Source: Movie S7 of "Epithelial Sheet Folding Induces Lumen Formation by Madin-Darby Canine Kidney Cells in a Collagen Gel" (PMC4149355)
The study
The authors grow sheets of Madin-Darby canine kidney (MDCK) epithelial cells on a soft collagen type I gel, cover them with a second collagen gel, and film what the cells do. They test the roles of cell adhesion, motility, apical-basolateral polarity and the stiffness of the surroundings.

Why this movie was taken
It is the polarity test. The cells are treated with transforming growth factor-β1 (TGF-β1), used here to alter apical-basolateral polarity (1.5 ng/ml for 2 days in the related staining experiment; the dose for this movie is not stated separately), and overlaid with collagen gel. It is a single-panel, grey-scale phase-contrast time-lapse with no fluorescent marker. The methods give a 10× objective, 37°C, and one image every 5 min, with imaging beginning immediately after the overlay. One second of video is 150 min of real time; there are 309 frames. No clock or scale bar is visible in the frames supplied. No untreated control is shown alongside.

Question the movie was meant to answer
How do TGF-β1-treated cells move, and what happens to the shape of the colony, after the collagen overlay?

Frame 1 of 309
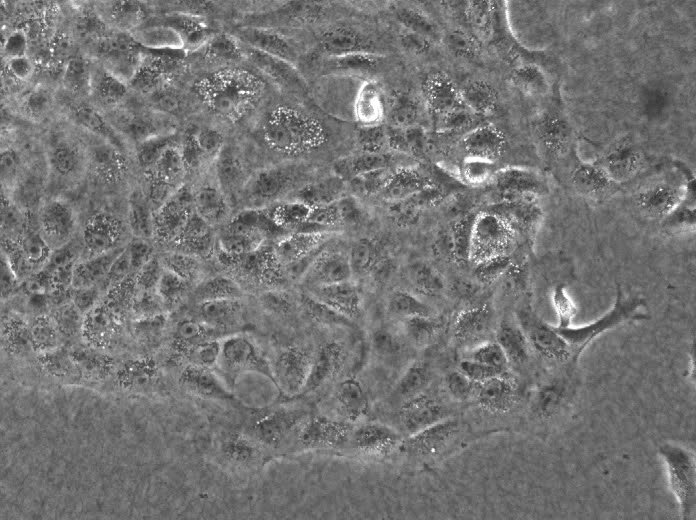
These MDCK kidney cells form a flat epithelial colony on soft collagen I, and the second gel has just covered them, so a surface that normally faces fluid now faces matrix. In an untreated sheet, E-cadherin junctions couple neighbours, tight junctions separate the apical from the basolateral membrane, and integrins grip the collagen below. In earlier overlay work, collagen touching the apical side engaged β1 integrins and drove MDCK cells to reorganise around lumens. TGF-β1 can weaken junctions and polarity and promote spreading and migration, so the test is whether cells with altered polarity still move together and reshape the colony.

At the start the colony is a broad, mostly continuous sheet with wide cell-free gel around it. Many cells are spread thin, with nuclei and nucleoli visible, and their outlines vary from polygonal to elongated rather than forming a tight cobblestone. At the margin, one cell extends a long branched process onto bare gel, and a few cells lie apart from the main sheet; both fit a partly mesenchymal state, though neither proves it without a control. Granules, probably vesicles or lipid droplets, crowd some cells, while a few bright, rounded cells are probably dividing, dying or loosely attached. Phase contrast cannot show polarity itself, and one frame cannot show movement.

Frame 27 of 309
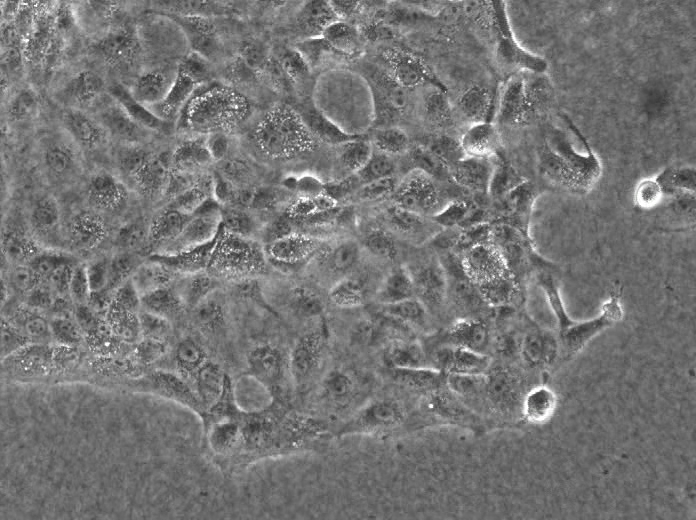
Over about two hours under the overlay, the TGF-β1-treated sheet stays spread, while its cells shift locally and its free edge comes under visible tension. The margin draws into smooth concave arcs between protruding cells, a shape expected when actomyosin contracts along an edge held at a few adhesions. The chain of cells reaching out from the colony thins and then parts between frames 23 and 27: one end draws back toward the sheet, leaving a rounded cell outside. This suggests that pulling exceeded the strength of a junction or matrix attachment there.

The branched marginal cell shortens its long process, and a corner cell rounds up, probably through loss of adhesion, although division or death remains possible. Inside, cells elongate and exchange places while the large granular cells shift little. A clear oval area becomes smooth-rimmed as the bright cell beside it flattens; it is probably a gap in the sheet, but a fluid-filled space cannot be excluded. There is no coordinated folding yet.

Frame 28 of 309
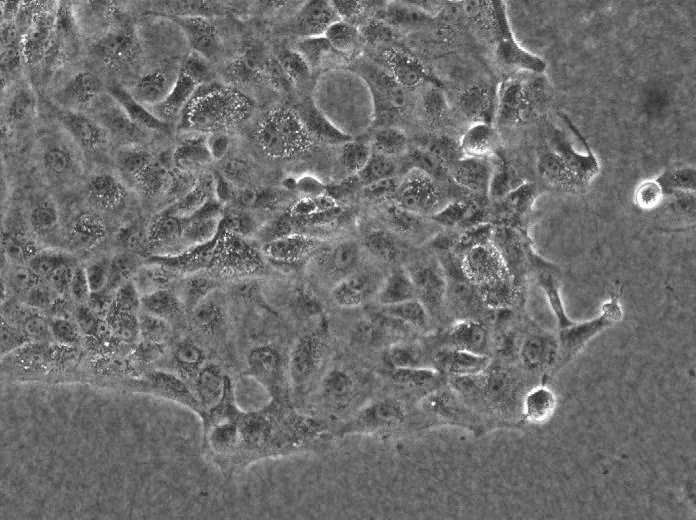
The TGF-β1-treated sheet holds its shape over this single five-minute step. Its concave free edges, the branched marginal cell and the gap left by the parted chain are all essentially unchanged. The detached cell outside stays rounded and neither reconnects nor respreads, while the rounded corner cell remains tethered to the sheet by a thin strand. The edge is therefore probably close to a short-term balance between actomyosin pull and adhesion, so the earlier break looks like a local failure rather than the start of a general retraction.

Inside the colony, cells and their granules make only small adjustments. The paired cells bordering the triangular granular cell stay pressed against it along the same curved boundary. The whole image dims by about 6% at this step while staying equally sharp, so slight changes in how granules and borders look are not evidence of vesicle transport or junction remodelling. Both clear ovals keep their smooth rims, and no folding or collective flow has begun.

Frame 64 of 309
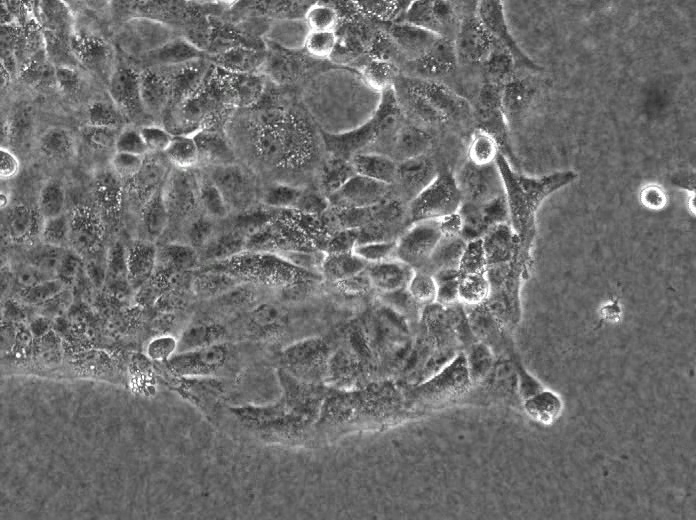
Over these three hours the TGF-β1-treated colony pulls in its outward-facing side, so the balance I inferred at the edge was only brief. The branched marginal cell tears free of its far tip by frame 35, leaving a small anchored remnant on the gel; the strand that still linked it along the margin parts by about frame 40, and both ends merge back into the sheet. The neighbouring lobe also withdraws. Later a star-shaped cell there extends a new process, so the margin still protrudes while it contracts, probably through actomyosin pull outpacing adhesion.

Just behind this margin, spread cells become compact, with bright borders and rounded shapes, mostly after frame 46. They are probably getting taller or loosening from neighbours and matrix; this could be early local thickening, but phase contrast cannot show a fold. The lower corner also blunts into a smooth arc.

Behaviour remains uneven: the large clear oval persists, its lower side wrapped by a crescent-shaped cell, while the smaller one loses its crisp rim. A coarsely granular cell at the lower edge may be dying, and a bright pair of cells deeper in the sheet may have just divided.

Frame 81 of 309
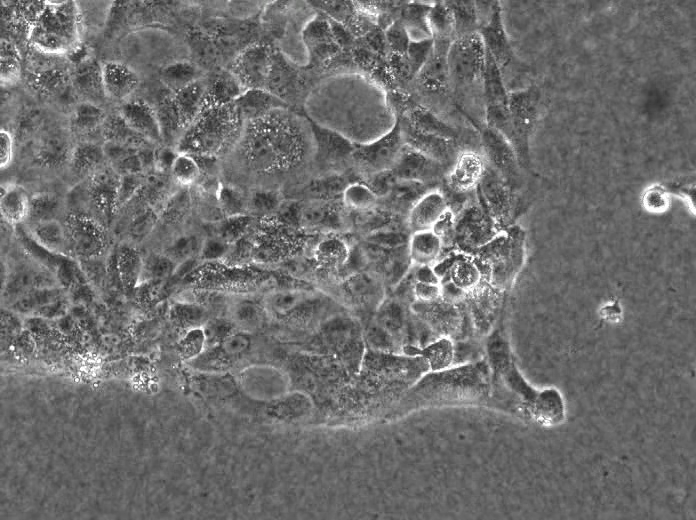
Over about 85 minutes, the TGF-β1-treated colony keeps contracting by local pulls. The star-shaped marginal cell withdraws its new process within the first 45 minutes, so that protrusion never became a stable foothold. The lower edge retreats inward and stretches into a deeper arc, while the corner cell stays anchored, as expected if actomyosin tension outpaces adhesion. Deeper in, small cells draw together and their neighbours radiate from that spot, probably a local contractile focus.

Behind the outer margin, the compact cells sharpen into separate bright-edged domes, which suggests greater height and weaker side-to-side contact, still without a visible fold.

Some cells may be dying: a second granular remnant appears at the lower edge, and the rounded cell near the margin shrinks, then blebs, although blebbing alone can also mean a cell contracting and losing its adhesions. The cell beside the large oval rounds, turns ragged, then disappears as a separate body; the gap shifts into a broader, smooth-rimmed ellipse. Respreading rather than death is possible there. Near the lower margin, the smaller clear oval, present since the start, regains a smooth rim by about frame 76 as the cells around it tighten; phase contrast cannot identify its contents.

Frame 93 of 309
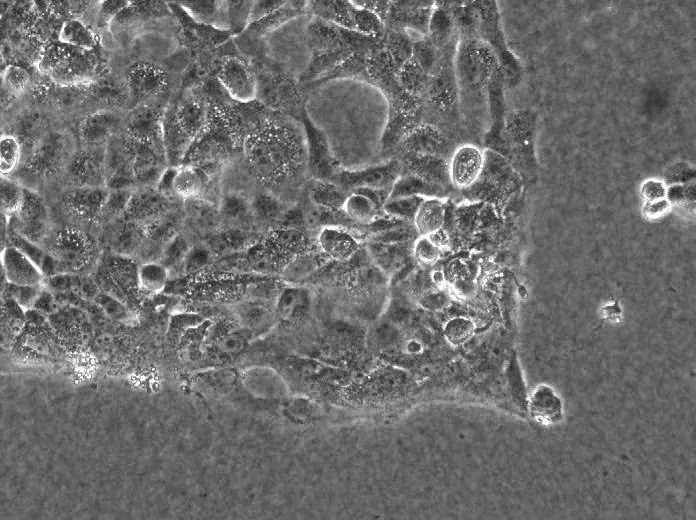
Over this hour, the TGF-β1-treated cells keep rearranging as individuals, while the colony outline barely moves. The lower arc and corner cell hold, though the cell bridging to that corner narrows into a taut strap, probably under continuing actomyosin pull. Neighbours stretch along the large clear oval and draw it into a flask with angular lower corners. Such distortion fits a gap shaped by local traction better than a pressurised lumen, without excluding fluid.

Compact, bright-edged cells are now also prominent well inside the sheet, so loosening or rounding is no longer confined to the margin. Among the marginal domes, however, several borders blur or shift, giving no steady build-up toward a fold. Near the lower margin, a compact cell sheds a small round body, perhaps a large bleb or fragment.

The blebbing cell near the margin becomes a smooth, bright-rimmed oval, so it has recovered a continuous surface and death is now less likely. Outside the colony, the rounded cell becomes a similar-sized pair within ten minutes, probably by division.

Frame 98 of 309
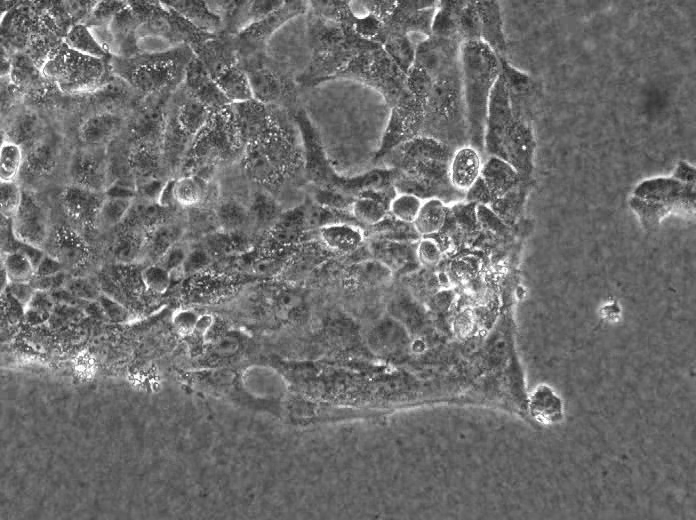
The cells keep switching between compact and spread states within 25 minutes, and no collective fold appears. Outside the colony, the pair I read as daughters flattens, pushing a thin, ruffled sheet onto the gel by frame 98. This rapid respreading supports division over death and shows that these cells can still form adhesions and protrude between the gels, probably through integrin engagement and actin polymerisation.

Behind the outer margin, cells beside the smooth oval cell gain sharper, angular borders, while the domes below crowd into a bright, granular cluster in which individual outlines become hard to follow. Local contraction with piling is likely; blebbing and death could also contribute. Elsewhere, a rounded cell beside the large coarsely granular cell flattens into a polygon, so compaction is reversible.

The lower edge smooths into a longer, taut arc without clear net retreat, consistent with tension being redistributed between anchors. The large gap keeps its flask shape, its neighbours still stretched along it.

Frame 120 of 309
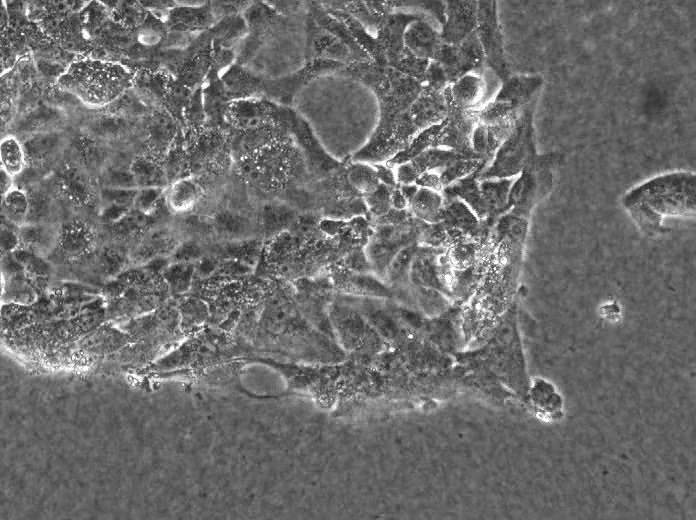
Over this 110 minutes the TGF-β1-treated cells move mainly as individuals, crawling past one another without folding together. The smooth oval cell near the outer margin bends, stretches into a thin, winding body by frame 109 and threads between neighbours toward the tip of the large gap. That is active migration, so its earlier blebbing was not the start of death. Just above it, a long cell draws in its tail over about an hour and rounds up, either releasing its rear or preparing to divide.

Both free edges protrude again. The outer margin pushes out pointed cells and thin lamellae, joined by concave arcs, while the taut lower arc gives way to a ragged, granular edge, probably as the tension-bearing strap is remodelled or released. The gap's angular corners relax into a smooth teardrop, which fits shifting traction.

In the marginal cluster, small round bodies give way to a granular patch with cells stretched beneath it. Piling and death both remain possible. The separate cell outside keeps a broad, smooth-fronted spread.

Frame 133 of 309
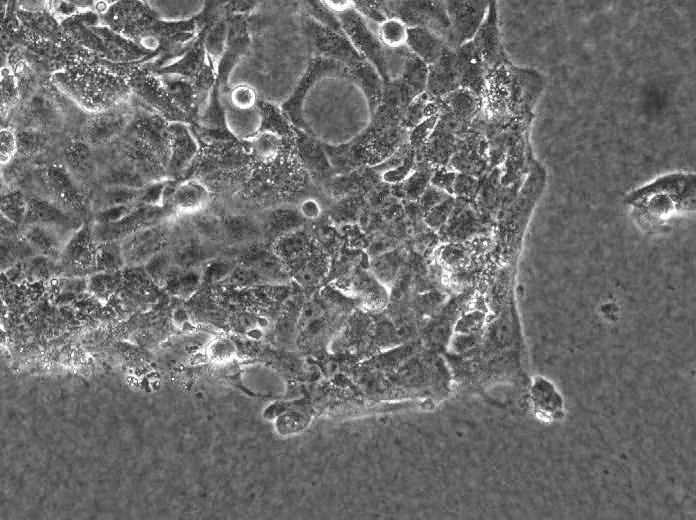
The TGF-β1-treated cells keep changing contacts and shape one by one over these 65 minutes, without a coordinated fold. The cells around the large gap let go of its pointed tip, and the gap becomes nearly circular and clearly smaller. Local traction has probably evened out as neighbours crept inward; the shrinkage argues against inflation by fluid, although a draining lumen remains possible.

Below the gap, bright-edged compact cells flatten into a lower mosaic, again showing that compaction reverses. Beside them, a granular cell pushes out a dark knob whose neck thins and parts by frame 131, leaving a rounded body. It could be a shed fragment or a small cell pulling free.

On the lower edge, a lobed cell bulges onto the gel while the edge beside it tightens into a straight band, so tension has partly rebuilt. Bright round cells appear inside the colony by frame 131, probably entering mitosis or losing adhesion. At the outer margin, the former bright dome becomes a granular patch, by either spreading or dying, while smooth lamellae hold the boundary.

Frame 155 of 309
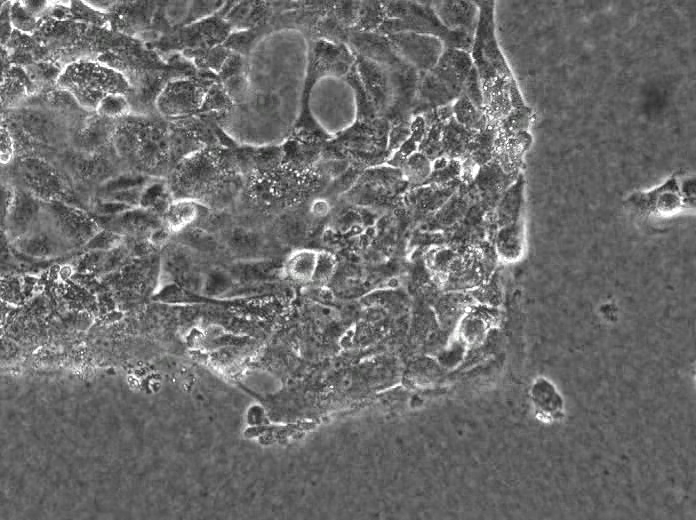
The TGF-β1-treated colony pulls in its outer side again over these 110 minutes, while cells inside still round up and respread singly. The marginal lamellae withdraw between about frames 140 and 148, and one edge cell shortens into a smooth, bright-rimmed cylinder along the margin, probably as contraction outpaces adhesion. The sheet retreats from its lower corner, leaving the corner cell alone and unchanged in shape. I called that cell an anchor; it now looks more like an inert, perhaps dead, body stuck to the gel. The lobed cell on the lower edge collapses into beads, probably dying.

Below the near-circular gap, a rounded cell gains a cleft in a single step at frame 144, becomes two bodies and flattens by frame 148, which fits division. Deeper in, two flat neighbours that already share a wall by frame 149 brighten and round together between frames 153 and 154. The older wall and the speed argue for joint contraction rather than cytokinesis.

The near-circular gap loses nearly half its area, while the clear space beside it extends downward and takes in a side lobe as the rounded cells there flatten, becoming the larger of the two. Cells are therefore closing one opening while letting the next widen, which fits shifting local traction. No coordinated fold appears.

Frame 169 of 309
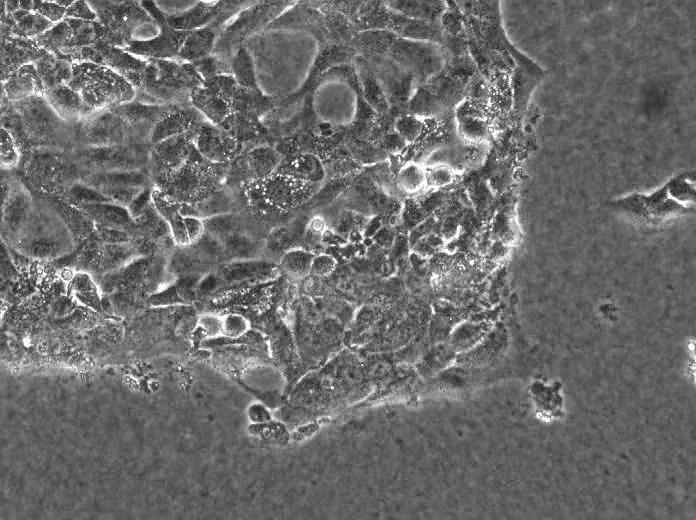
The TGF-β1-treated cells close over open space inside the sheet in these 70 minutes, while the colony still shows no coordinated fold. Cells around the larger gap cover most of its lower end by frame 162, then pull the remainder into a triangle. Its near-circular neighbour loses about a quarter of its area. Crawling from one side plus uneven traction explains this best, although a collapsing fluid space remains possible.

Behind the outer margin, a cell rounds up by frame 157. Near it, an elongated, bright-edged cell shortens toward another rounded cell, leaving two bright bodies beside a smooth, raised-looking rim by frame 167. This is probably local piling through contraction, though blebbing is possible. The cylindrical edge cell also shortens and merges into a ragged margin, while a pointed protrusion forms farther along.

The paired neighbours that had rounded together relax by frame 160 and later show two distinct outlines side by side, so their contraction was brief and reversible. The isolated corner body turns clumpy, supporting death, and the separate outside cell flattens and elongates, tapering toward the colony.

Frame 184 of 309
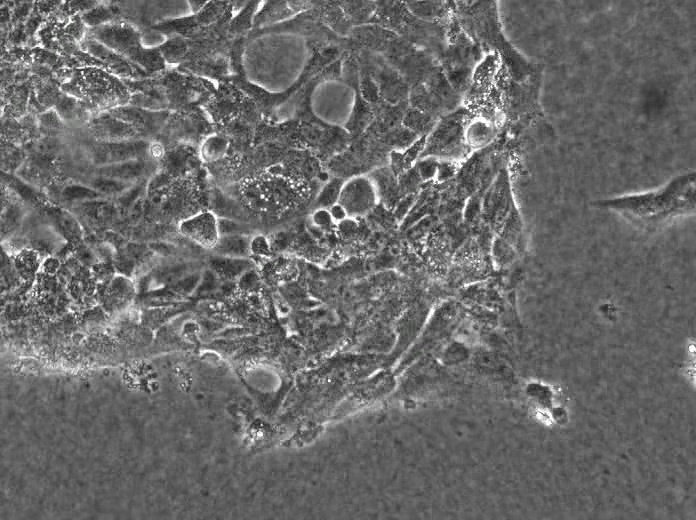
The TGF-β1-treated cells cycle between rounding, elongation and respreading over these 75 minutes, still without a shared fold. Deep in the sheet, a club-shaped cell stretches a neck as its knobbed tip moves away from the body. The neck parts by about frame 175, leaving a small round body, while the two-lobed remainder becomes one compact, angular outline. Local traction on an adherent process could sever it, though blebbing or separation of two cells is possible. Beside a granular cell, a bright pair appears by frame 177 and flattens by frame 184, again showing reversible compaction.

The two marginal bodies I read as piling lose their bright outlines by frame 174, so any thickening there was transient. Close by, just behind the outer margin, another cell becomes a bright-rimmed ball by frame 174 and is still round at the end without splitting, which probably reflects lost spread adhesion or a slow mitosis. Nearer the lower margin, cells stretch into parallel strands, probably aligned by tension, while the colony pushes thin lamellae outward. The separate outside cell extends its tapered tip toward the colony.

The larger gap relaxes from triangle to smooth oval and its neighbour gains a point, so local forces keep shifting without full closure.

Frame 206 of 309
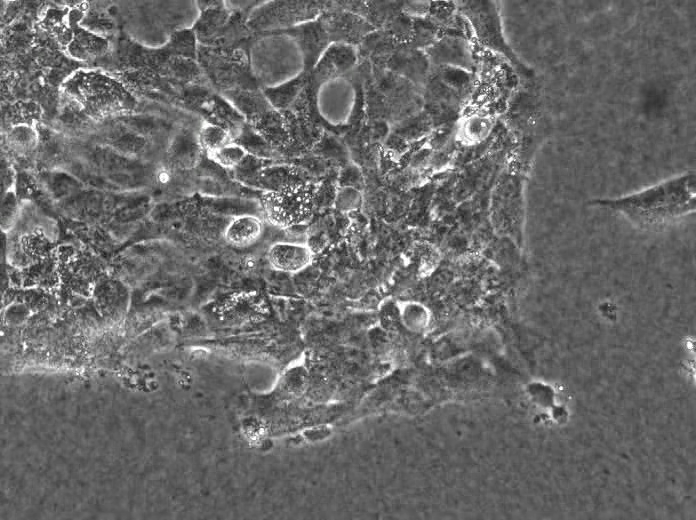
The TGF-β1-treated cells keep reorganising singly over these 110 minutes, and the lower margin pushes back out as tension there is redistributed. Its parallel strands break up by about frame 195, while a thin lamella spreads out and touches the clumpy corner body, so even probable debris may serve as a foothold. A spike at the lowest tip extends by frame 191 and is withdrawn by frame 202.

Deep in the sheet, a brightly rounded cell becomes two adjoining bodies between frames 199 and 202, which fits division. By contrast, the two bright ovals near the coarsely granular cell come from separate cells: the angular one rounds up, and a neighbour pulls in its tail. The granular cell itself compacts, probably by contraction.

The clear oval at the lower margin appears to open onto cell-free gel, favouring a gap over a sealed lumen. The two larger gaps persist, and no coordinated fold forms.

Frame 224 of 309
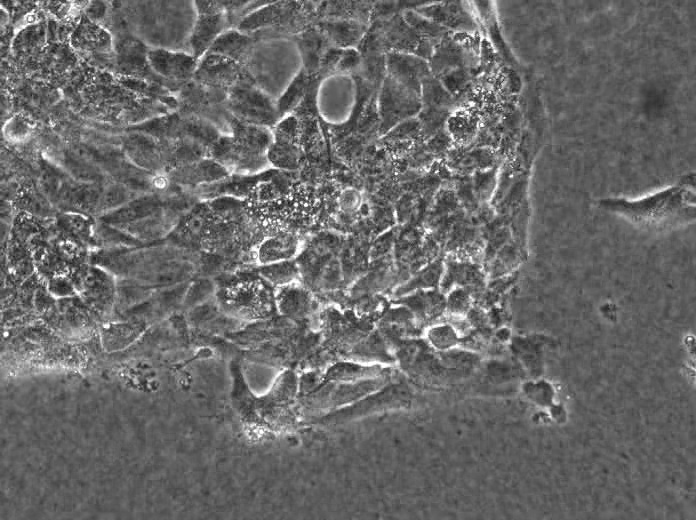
The TGF-β1-treated cells reverse much of their recent rounding within 90 minutes, so it still does not build into a shared fold. The two bright ovals near the coarsely granular cell lose their rounded form by about frame 215, and that cell's granules spread over a wider area, probably as the cell relaxes and flattens. Deeper in the sheet, the pair I read as daughters broadens and settles among its neighbours, which supports division. Nearer the lower margin, a round cell persists until frame 215, then becomes angular as adjoining cells gain sharper borders.

At the lower edge, a thin process appears beside the clear oval at about frame 212 and thickens into a cell wall on its previously open side. The cells therefore appear to be enclosing a pre-existing gap by crawling around it, rather than inflating a lumen. Cells beside it stretch again into parallel, bright-edged bands, suggesting renewed tension. The larger inner gap is drawn to a downward point while its neighbour barely changes, consistent with local traction.

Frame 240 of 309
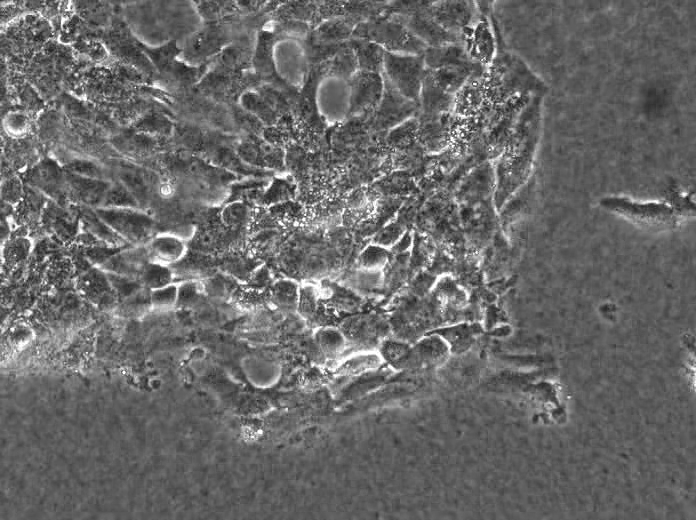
The TGF-β1-treated cells keep pulling on one another locally over these 80 minutes, without a shared fold. The larger inner gap loses its point and rounds by frame 232, then narrows to a smaller oval, as its neighbour is drawn to a downward tip by about frame 229. This again fits neighbours advancing under changing traction, though fluid loss remains possible. The clear oval at the lower edge stays enclosed and becomes rounder.

Beside the coarsely granular cell, a round cell carries small peripheral bulges from frame 227, then loses its outline between frames 237 and 240; blebbing followed by spreading or disintegration could explain this. Next to the lower clear oval, a ragged round body appears by frame 235 and becomes scattered granules, probably a dying cell.

The outer margin protrudes to a point along its upper part but withdraws lower down. Near the corner body, the lamella resolves into parallel strands, suggesting renewed tension. The separate outside cell narrows without its tip advancing.

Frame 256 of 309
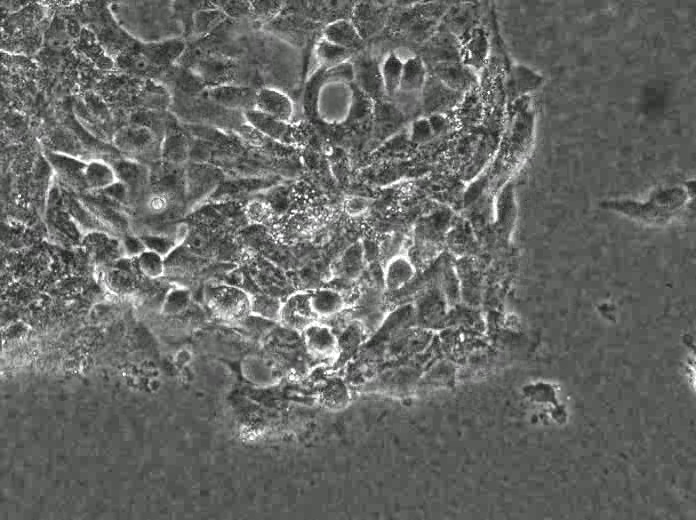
The TGF-β1-treated cells are still proliferating and rearranging singly over these 80 minutes, without a shared fold. Between the inner gaps and outer margin, two cells round up by about frames 249 and 250, split into pairs at frame 253 and begin to relax by frame 256. This is the clearest evidence of division so far, showing that mitotic rounding contributes to the compaction I have been describing.

Near the lower margin, by contrast, an elongated cell contracts beside an already rounded one, giving two bright-edged bodies by frame 256. These are separate cells, probably losing spread adhesion.

The colony's strands release the corner body by frame 243 and withdraw, so that foothold fails; the lower edge then tautens, as expected under actomyosin tension. The larger inner gap opens again from about frame 246: its lower border stays crisp while the textured cells above and beside it give way to a broad, featureless area with a soft upper limit. Bordering cells have probably pulled back, although part of the area could be a very thinly spread cell. Its neighbour loses its downward point and rounds.

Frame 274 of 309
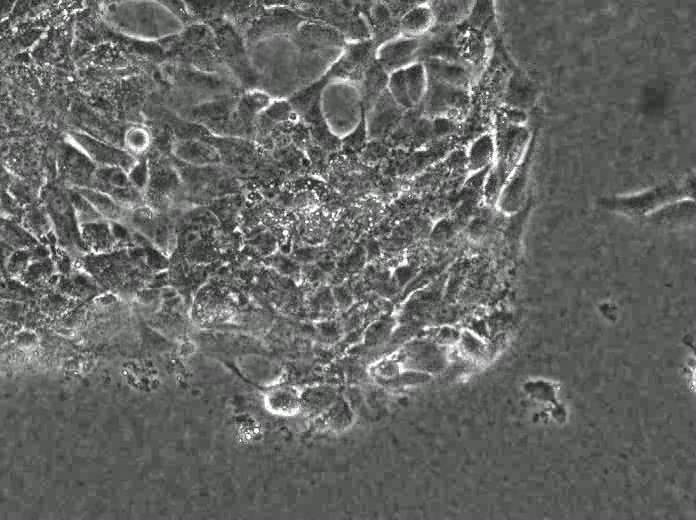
The TGF-β1-treated cells swap compact and spread states between regions over these 90 minutes, again without a shared fold. Near the lower margin, the cluster of bright, rounded cells flattens into a low mosaic, mostly between frames 262 and 268, probably by rebuilding adhesions. As it does so, edge cells become bright-rimmed from about frame 265, one cell rounds at the rim by frame 268, and the lower corner is pulled from a blunt angle into a smooth arc, as expected if contraction has shifted outward.

The larger inner gap gains a clear outline again from about frame 265 and is wide by frame 268, which supports reopening by retreat of its border cells. Its neighbour lengthens and is drawn down to a point, again fitting local traction.

The larger of the recent mitotic pairs relaxes into two cells sharing a straight wall, supporting division. Beside the larger gap, a cell rounds by frame 260 and flattens by frame 274. Deeper in the sheet, a spread cell becomes a bright-rimmed ball within one five-minute step at frame 265 and stays round without splitting; mitosis or detachment remains possible.

